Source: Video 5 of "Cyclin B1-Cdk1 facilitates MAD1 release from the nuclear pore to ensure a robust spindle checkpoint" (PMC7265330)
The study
The authors ask how the mitotic kinase cyclin B1-Cdk1 and the spindle checkpoint protein MAD1 are connected in human cells. They used CRISPR/Cas9 to change two acidic residues of MAD1 to lysine (E53K/E56K) in both alleles, in RPE1 cells that also carry cyclin B1-Venus and Ruby-MAD2, each tagged on one allele.

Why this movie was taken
It shows mutant clone 8B12 in 166 nM reversine, an MPS1 kinase inhibitor used at a low dose for partial inhibition and added just before imaging. SiR-DNA, a live DNA dye, was added 3 h before filming. Video 4 is the parental-cell counterpart. Widefield epifluorescence, one greyscale panel, one image every 2 min, 48 frames (about 94 min if all are consecutive). No clock is printed. Scale bar 5 µm. The single channel is most likely SiR-DNA (chromosomes), but no label in the frames confirms this.

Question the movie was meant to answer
How do the chromosomes of MAD1 mutant cells behave through mitosis when MPS1 is partly inhibited?

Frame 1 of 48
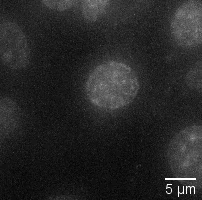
The central cell has not yet entered overt mitosis: its chromatin still fills a smooth-edged, round nucleus about 8 to 9 µm across, which implies an intact nuclear envelope. The fine granular texture, with denser patches at the rim, fits late G2 or the very start of prophase, but no separate chromosomes are resolved. The neighbours also have interphase-like nuclei. I take the signal to be SiR-DNA, so MAD1, MAD2 and cyclin B1 are not seen here.

From other work, cyclin B1-Cdk1 drives chromosome condensation and envelope breakdown. MAD1 sits at nuclear pores in interphase, then moves to unattached kinetochores, where MPS1 signalling helps recruit it. There the MAD1-MAD2 complex promotes assembly of the mitotic checkpoint complex, which restrains APC/C-Cdc20. This protects securin and cyclin B1 until every chromosome is attached, and so delays anaphase.

The charge-reversing E53K/E56K change reduces the cyclin B1 that associates with MAD1, and is reported to weaken the checkpoint (described in PMC7298293). Low-dose reversine removes some MPS1 activity, so a checkpoint already compromised may not wait. The readout is whether chromosomes congress and align before they separate, or whether anaphase starts early, leaving misaligned or lagging chromosomes.

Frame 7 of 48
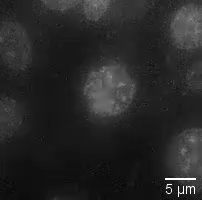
The central cell is probably in prophase, with its chromatin still held in one compact, roughly round territory 8 to 9 µm across. Nothing shows that the nuclear envelope has broken down over these 12 minutes: the outline stays smooth, and the chromosomes have neither spread into the cytoplasm nor gathered toward a plate. By the latest frame the chromatin looks slightly coarser, with brighter clumps at the rim and inside, as expected if condensin and cyclin B1-Cdk1 are compacting the chromosomes. How far condensation has gone cannot be judged, because video compression has smoothed patches of both this nucleus and a non-dividing neighbour, so those blank areas are not chromatin-free spaces.

In other work, MAD1 at nuclear pores helps build checkpoint complexes before envelope breakdown. In these RPE1 mutants, losing the cyclin B1 interaction hinders MAD1's release from the pores, so that it accumulates at kinetochores only at or just before envelope breakdown (described in PMC7298293). The mutation could therefore already be affecting the cell, but the DNA signal cannot show it. The checkpoint's main test starts once kinetochores meet spindle microtubules.

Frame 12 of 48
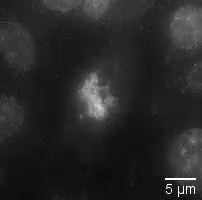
The cell has entered mitosis and is in prometaphase, with spindle microtubules probably capturing its chromosomes and drawing them toward the equator. The envelope most likely broke down around frames 8 to 9, when the chromatin lost its smooth, round outline. The mass then contracted, with the sharpest change in the last two minutes, into a brighter, irregular bar about 7 to 8 µm long that looks like a forming plate seen edge-on. Its projected area has roughly halved since breakdown.

Congression is incomplete: a chromosome cluster and a projecting arm lie on one side of the bar, and a small separate body, probably a chromosome, on the other. Kinetochores there may lack stable bipolar attachment, which a competent checkpoint should detect. MPS1 also supports error correction, so reversine could contribute, but stragglers are normal this early. The chromatids have not separated, so whether the weakened checkpoint will wait remains open.

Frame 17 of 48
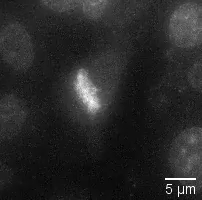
The cell has completed congression as far as this focal plane shows, and now holds its chromosomes in a metaphase-like plate with no sign of anaphase. The cluster and projecting arm joined the main mass within about 2 to 4 minutes. The small separate body stayed off the plate through frame 14, was faint beside it at frame 15, and was no longer distinct by frame 16. It probably congressed, though it could have left focus. The plate then became straighter and more compact, about 7 to 8 µm long and 2.5 to 3 µm wide.

Underneath, kinetochores have probably gained bipolar attachments, with motors and microtubule dynamics centring the chromosomes. Partial MPS1 inhibition has not visibly stopped most of them from aligning, although how far the drug inhibits the kinase here is not reported. The cell did not separate its chromatids while the straggler was visible, roughly 10 to 14 minutes after envelope breakdown. That could reflect residual checkpoint signalling, or simply the time APC/C-Cdc20 needs to degrade securin and cyclin B1 even with little restraint. Alignment alone therefore does not show that the checkpoint is intact.

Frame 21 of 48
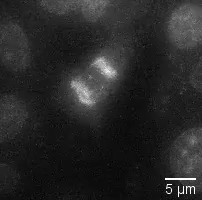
The cell has entered anaphase: its sister chromatids have separated and the spindle is carrying them apart as two roughly parallel sets. The plate was unchanged in width at frame 18 and about 0.8 µm wider at frame 19, so separation probably began between them. Two sets were distinct at frame 20, and by frame 21 their centres are about 5.4 µm apart. Underneath, APC/C-Cdc20 has presumably degraded securin and cyclin B1 far enough to free separase, which cleaves cohesin. Kinetochore-fibre shortening and spindle elongation probably both drive the movement.

Anaphase began roughly 18 to 22 minutes after envelope breakdown, and only about 4 to 6 minutes after the straggler was lost from view. The cell therefore did not exit with an obviously unaligned chromosome, though one could lie out of focus, and this single timing cannot show whether its checkpoint waited. At frame 20 faint chromatin spans the gap, and at frame 21 weak specks remain there. These may be trailing arms or small lagging fragments; one frame cannot rule out noise, and no bright chromosome is left behind.

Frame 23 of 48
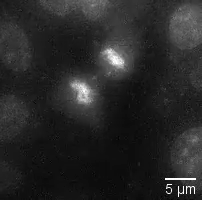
The cell has moved into late anaphase and is probably starting cytokinesis. The two chromatid sets drew from about 5.4 to 7.5 µm apart, slowing in the second 2-minute step, and each became brighter and smaller. Light microscopy in other cell types found chromosomes most compact in late anaphase, but volume electron microscopy of RPE1 cells found their volume already rising by then (PMC11346515). The brightening may therefore reflect chromosomes clustering tightly as much as condensing further. One set bends while the other stays bar-like.

The faint haze, probably dye in the cytoplasm, formed one continuous body at frame 21 but by frame 23 is two rounded territories with a dark gap between them. A cleavage furrow has probably ingressed, driven by RhoA and actomyosin as Cdk1 activity falls, though the membrane is unlabelled.

Faint specks recur between the sets in all three frames, which makes noise an unlikely explanation. At frame 22 both lie in the gap; at frame 23 one lies inside the bar-like set's territory and the other nearer the gap, on the bent set's side. They may be lagging chromatin from merotelic attachments or out-of-focus chromosomes; their small size and weak signal leave missegregation unproven.

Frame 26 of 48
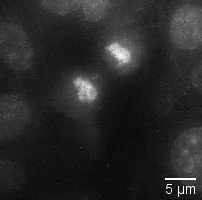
The two daughters are moving into telophase, with chromosome separation almost finished and the chromatin starting to reorganise into nuclei. The sets gain only about 0.5 µm over these 6 minutes, reaching about 8 µm apart, so anaphase movement has almost stopped. They stay at their brightest and most compact through frames 24 to 25, then dim and thicken at frame 26, so decondensation probably begins around 48 to 50 minutes. The bent one fills out into a lobed, rounder body with more even signal, while its sister remains bar-like. Falling Cdk1 activity and phosphatases such as PP2A-B55 are probably letting nuclear envelope form around the chromosomes, although the envelope is unlabelled.

The faint material between the sets takes two courses. In the bar-like daughter, the speck gives way to a short projection touching the main mass by frame 25, which fades into its edge by frame 26. This material was probably lagging chromatin that caught up with the set, but whether it has rejoined or is hidden by the brighter mass cannot be told. In the other daughter, a weak speck persists near the gap in every frame and looks like a short streak at frame 26. It could be trailing chromatin that will form a micronucleus, but it is too dim to confirm a segregation error.

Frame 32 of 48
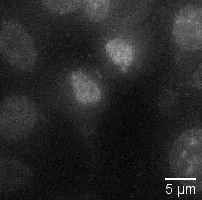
Both daughters are in telophase, decondensing their chromatin and rebuilding nuclei. The bar-like set has swollen from about 2 µm thick to a rounded body about 4 to 5 µm across. Its sister has lost most of its lobes and become a smoother oval about 6 µm long. Both dim gradually while neighbouring nuclei do not, and the total DNA signal of each daughter stays roughly constant, so the DNA is spreading out rather than bleaching. The nuclei stay about 8 µm apart, so segregation has finished. In other cells, resealed envelopes import proteins through nuclear pores, which drives this swelling.

In the formerly bar-like daughter, a small chromatin body stands out at the nuclear edge from about frame 28, looks nearly detached at frame 30, and abuts the nucleus again by frame 32. It is probably a nuclear bud or attached micronucleus, consistent with mild lagging. The other daughter's faint speck keeps recurring at about the same place beside the gap, about 1 µm from its nucleus, so it is probably a real body rather than noise; its nature is unconfirmed.

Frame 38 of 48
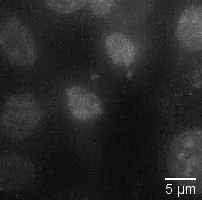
Both daughters are moving into early G1, with nuclei still decondensing as the cells probably re-spread and pull apart after cytokinesis. Over 12 minutes their centres go from about 8 to nearly 11 µm apart, mainly because the formerly bent-set nucleus moves about 2.4 µm away while its sister moves about 0.6 µm. This is too late to be spindle-driven segregation. Both nuclei dim and enlarge to about 6 by 4.5 µm, still smaller than their neighbours, and the formerly bent-set one becomes rounder. Brief smooth patches inside them are compression.

The formerly bar-like daughter's chromatin body separates from its nucleus, on a thin connection or barely touching until frame 37, with a small gap at frame 38. It is probably a micronucleus, though its envelope is unlabelled.

The other speck persists, sharpens and stays behind as its nucleus retreats. It now lies between the daughters, about 2.5 µm from the edge of that nucleus and nearly 4 µm from the other. It could be a chromatin fragment or midbody-associated dye. Mild missegregation is therefore likelier, but neither MAD1 nor reversine can be singled out as its cause.

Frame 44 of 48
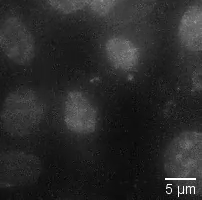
The daughters are continuing into early G1, and most of the change is in the formerly bent-set daughter. Its nucleus retreats another 1.5 µm or so and lengthens modestly, from about 6 to 7 µm long at a width just under 5 µm, probably as the cell re-spreads and its cytoskeleton pulls on the nucleus. Its sister's nucleus shifts less and changes little in shape, so their centres end about 12 µm apart. Both stay smaller than the neighbours, and any further decondensation is slight.

The separate chromatin body stays beside the formerly bar-like daughter's nucleus without merging, its centre about 1.5 µm from the nuclear edge by frames 42 to 44. This strengthens the case for a micronucleus, probably from a lagging chromosome or fragment.

The other speck persists as a short, irregular streak about 1.5 µm long, a little nearer the formerly bent-set nucleus. Its gap to that nucleus holds near 3 µm from about frame 39, so it is no longer being left behind. No chromatin thread joins it to either nucleus, so an intact bridge is unsupported, though a very thin one could escape detection. A stranded fragment or midbody-associated dye both remain possible.

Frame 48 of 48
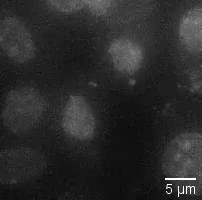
The daughters are settling into early G1, and little changes over these last 8 minutes. Their nuclei end about 13 µm apart, probably as the cells continue to re-spread, with little or no enlargement.

The chromatin body beside the formerly bar-like daughter's nucleus looks rounder and keeps its distance of about 1.5 µm without fusing, as expected of a micronucleus. The other speck still has no visible thread to either nucleus. It stays nearer the formerly bent-set nucleus and shifts with it, keeping a gap of about 3 µm. That weakly favours a fragment or small micronucleus in that daughter, although midbody-associated dye is not excluded.

Overall, this MAD1-mutant cell in reversine aligned its visible chromosomes, entered anaphase about 18 to 22 minutes after envelope breakdown and divided, probably with mild missegregation. Without checkpoint reporters, and from one cell, the movie cannot show whether its checkpoint was weakened, or whether MAD1 or reversine caused the errors.

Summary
A dividing cell should separate its chromosomes only after they are attached to the spindle. In other work, MAD1-MAD2 at unattached kinetochores restrains APC/C-Cdc20, and MPS1 supports that signal. Only DNA, presumably SiR-DNA, is visible here.

The central cell began in late G2 or prophase (frame 1, 0 min), and its nuclear envelope probably broke down at 14–16 min. The spindle gathered most chromosomes into a bar by 22 min. One straggler remained distinct until 26 min but not at 30 min, and a compact metaphase-like plate was present at 32 min (frame 17). Sister chromatids began separating at 34–36 min, 18–22 min after breakdown. By 44 min (frame 23) two compact sets were 7.5 µm apart, a furrow had probably formed, and faint chromatin trailed. From about 50 min the daughters decondensed their chromatin and rebuilt nuclei. By 94 min (frame 48) early-G1 nuclei lay about 13 µm apart, with one probable micronucleus and a second small body between them.

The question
The movie answers the question partly. In this mutant cell under partial MPS1 inhibition, the chromosomes condensed, congressed and formed an apparently complete plate (frames 12–17), then separated as two main sets (frames 20–23). Segregation was probably imperfect: faint material lagged at frames 21–23, and one piece became a micronucleus-like body beside a daughter nucleus (frames 28–48). The cell did not enter anaphase with an obvious unaligned chromosome, although one plane could miss it.

The parental cell in reversine (Video 4) took longer, about 24–28 min from envelope breakdown to separation, and left no comparable bodies in its gap. It was followed only about 38 min after separation began, and one daughter overlaps a neighbour. The difference fits a weaker checkpoint in the mutant, but two single cells cannot establish it. In other work, cells with a related triple MAD1 mutation lost kinetochore MAD1 at very low MPS1-inhibitor doses that wild-type cells tolerated (PMC7298293). Whether that happened here is not seen, because kinetochore attachment, MAD2 and cyclin B1 are not visible. Attributing the defect to the MAD1 mutation requires many cells of each genotype, with and without reversine.

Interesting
First, two small bodies appear, one associated with each daughter (frames 23, 38, 48). They could be sister chromatids of one mis-attached chromosome, or broken fragments. That they are paired is a guess, and the second could be midbody-associated dye. Centromere labelling, chromosome-specific FISH and a midbody marker would distinguish these.

Second, the straggler was lost from view only about 4–10 minutes before anaphase. A late-arriving chromosome may have had little time to correct faulty attachments and could be the source of the lagging material. I have low confidence, since it was not tracked through the plate, and the parental cell separated its chromatids within about 4 minutes of last showing a straggler without visible lagging. Fast 3D imaging with labelled kinetochores, and a brief delay of anaphase with an APC/C inhibitor, could test this.

Third, the micronucleus-like body stayed separate from its nucleus to the end and kept close to it. I am fairly sure that it is chromatin, less so that it has its own envelope. Lamin B1 and an import reporter would show whether it is enclosed and intact, and longer filming would show whether it persists or ruptures.

